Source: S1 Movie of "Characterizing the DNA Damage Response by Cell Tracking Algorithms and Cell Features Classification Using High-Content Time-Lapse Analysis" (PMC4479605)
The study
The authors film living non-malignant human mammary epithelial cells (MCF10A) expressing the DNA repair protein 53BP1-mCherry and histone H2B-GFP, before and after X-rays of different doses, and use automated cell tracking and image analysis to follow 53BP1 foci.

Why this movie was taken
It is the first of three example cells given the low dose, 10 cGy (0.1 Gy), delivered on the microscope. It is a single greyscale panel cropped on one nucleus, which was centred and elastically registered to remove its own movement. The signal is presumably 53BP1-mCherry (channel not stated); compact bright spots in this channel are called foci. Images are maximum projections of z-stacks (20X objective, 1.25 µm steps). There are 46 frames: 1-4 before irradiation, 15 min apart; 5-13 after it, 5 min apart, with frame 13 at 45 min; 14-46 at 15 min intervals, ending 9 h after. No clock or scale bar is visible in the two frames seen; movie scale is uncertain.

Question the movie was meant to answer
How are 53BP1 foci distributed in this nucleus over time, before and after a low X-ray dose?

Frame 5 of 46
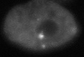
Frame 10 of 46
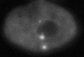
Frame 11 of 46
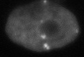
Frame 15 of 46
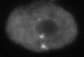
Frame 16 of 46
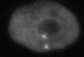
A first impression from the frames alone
53BP1 site with two loading phases: weak from 5 min, lost by about 105-120 min, strong from 135 min, then breaking up. Seen: a weak speck appears at frame 5 with the other early sites and persists at low level to about frame 16. It is indistinct in 17-18 and becomes a compact bright focus at nearly the same nucleolar position in frame 19. It stays bright for about six hours. Established: foci at X-ray breaks usually load within minutes and decline over hours, and compact or perinucleolar chromatin can be repaired slowly. Inference: one lesion may have been held in a weakly decorated state and then amplified, for example after moving to the nucleolar surface, resection, failed joining or entry into another cell-cycle phase. An unrelated spontaneous focus, or a focus moving in depth, remains possible. The abrupt step within one 15 min interval is the unusual part.

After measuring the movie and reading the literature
Repair spot fades, then returns much brighter
In one cell given a low X-ray dose, a faint spot of the DNA repair protein 53BP1 beside the nucleolus fades into the background for at least two frames, and a spot about twice as bright then appears at almost the same place, stays for about six hours and breaks up.

What cannot be tested comes first. These are single-channel maximum projections, so depth, lesion identity, resection and cell-cycle phase are out of reach, and there is no sham movie. The pixels give one event at one site in one nucleus.

That event is real. A faint 53BP1 speck beside the nucleolus appears at frame 5, absent in the four earlier frames, and stands at or above the 99th percentile of random nuclear sites in all 11 frames to 75 min, weaker at 90 min. At 105 and 120 min it is below the 95% control level, though a trace may remain. At 135 min a compact focus stands there with about twice the earlier speck's signal. It grows until about 330 min and breaks up at 510-525 min. Nucleolus contrast, edge width, noise and the neighbouring old focus show no matching step.

Is it one lesion? The site moves 0.93 px across the gap, less than its usual 45 min wander of 1.23 px, and no second spot is seen arriving. But position is weaker evidence than it looks. A random new focus would land so near 0.3% of the time over the nucleus, yet 12% of the time inside one of the paper's repair domains. The speck was beside the nucleolus from the start, so migration to its surface is not supported.

The complete sequence was found in 0 of 5 other movies. Strengthening at one site is common: automatic hits in 5 of 5, with few checked by eye. The most telling case counts against a radiation-specific reading. In S8, before any X-rays, a focus dims over about 2.5 h from 0.71 to 0.16-0.19 of nucleoplasm and returns to 0.74 in one 15 min interval at the same place. Re-brightening therefore occurs at spontaneous foci too.

The source paper shows this cell only as a time-collapsed projection. Its other foci figures are population sums or displacements, in which 10 cGy departs little from control. It states that low-dose foci recruit protein directly, and that 0.1 Gy foci cannot be told from spontaneous ones. The nearest other paper reports X-ray foci gaining 53BP1 over hours, on average. What remains new is the order at a single site. Ten abstract searches are a limited test.

I put 50% on one site reloading, 38% on a fresh focus in the same domain, and 12% on depth or merging. The more novel claim, that an X-ray lesion itself lost and reloaded its 53BP1, gets 20%. Raw z-stacks, a break marker and sham nuclei would decide.

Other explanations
1. A new focus (spontaneous or replication-linked) in the same preferred domain (about 38%). For: the paper says 0.1 Gy foci cannot be told from spontaneous ones and that domains are reused; S2 makes a bright focus at frames 18-19 where none was seen. Chance of landing within 1.7 px is 0.3% over the nucleus and 2% in the perinucleolar ring, but 12% inside one 7.5 µm² domain at 0.1 µm² per px (movie scale uncertain). Against: 12% is still low, and the gap movement is small.
2. Depth, projection or focus change (about 8%). For: no z-stack, deforming nucleus. Against: nucleolus contrast, edge width, noise and old focus steady; spot width unchanged.
3. Merging or arrival of another spot (about 4%). For: the paper favours merging at high dose. Against: none seen nearby at frames 16-18; a fast arrival within 15 min is possible.
4. 53BP1 freed from other foci feeding this site: could add to 1 or to the main reading. The lower focus fades over frames 15-20 and the old focus brightens at 20-21. One cell, correlation only.

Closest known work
Nearest: PMC7555951 (opened): live U2OS 53BP1-GFP, foci followed after X-rays every 20 min; X-ray foci gain intensity, area and total protein over hours. Same: late gain of 53BP1 at X-ray foci. Differs: averages, gradual, no undetectable interval in the passages read. Left as new: only the single-site order weak, undetectable, strong, in one cell.
PMC4479605 (source, opened): same cell; domains, direct recruitment at low dose, delayed large foci; no two-phase site.
PMC5855741 (opened): live U2OS foci for 75 min; appearance, merging, splitting; too short.
PMC12461648 (opened): compact and amorphous 53BP1 foci; no re-loading of an X-ray site in the passages read.
PMC12664897 (opened): one Cas9 locus, fixed cells; late persistence attributed to repeated cutting.
PMC3834810 (opened): late G2 and heterochromatin repair, cites 53BP1 repositioning in enlarged foci; possible mechanism only.
PMC6251881 (opened): 53BP1 with cell-cycle reporter; population counts.

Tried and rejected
Focus or brightness change at 16-19: not supported. My first edge-sharpness number did fall, 0.35 to 0.21 over frames 13-19, but it included the fading lower focus; a focus-free left-edge width was steady. Local defocus: width constant. Repeated frames: none. Merge: no nearby candidate. Movement to the nucleolus: position constant. Shared dip in S1 and S2 at 17-18 as an instrument fault: S2's upper cluster does bottom then, but S3's main foci are bright and S1's old focus is rising, so unlikely, not excluded. Used with caution: S3's lower site rises 0.59 to 2.0 over frames 7-10 while a spot about 7 px away fades, so it may be a merge. S5 frame 10 is misregistered. Corrected from my first version: the S8 site was dimmed, not lost, and S5 does have linking-screen hits.

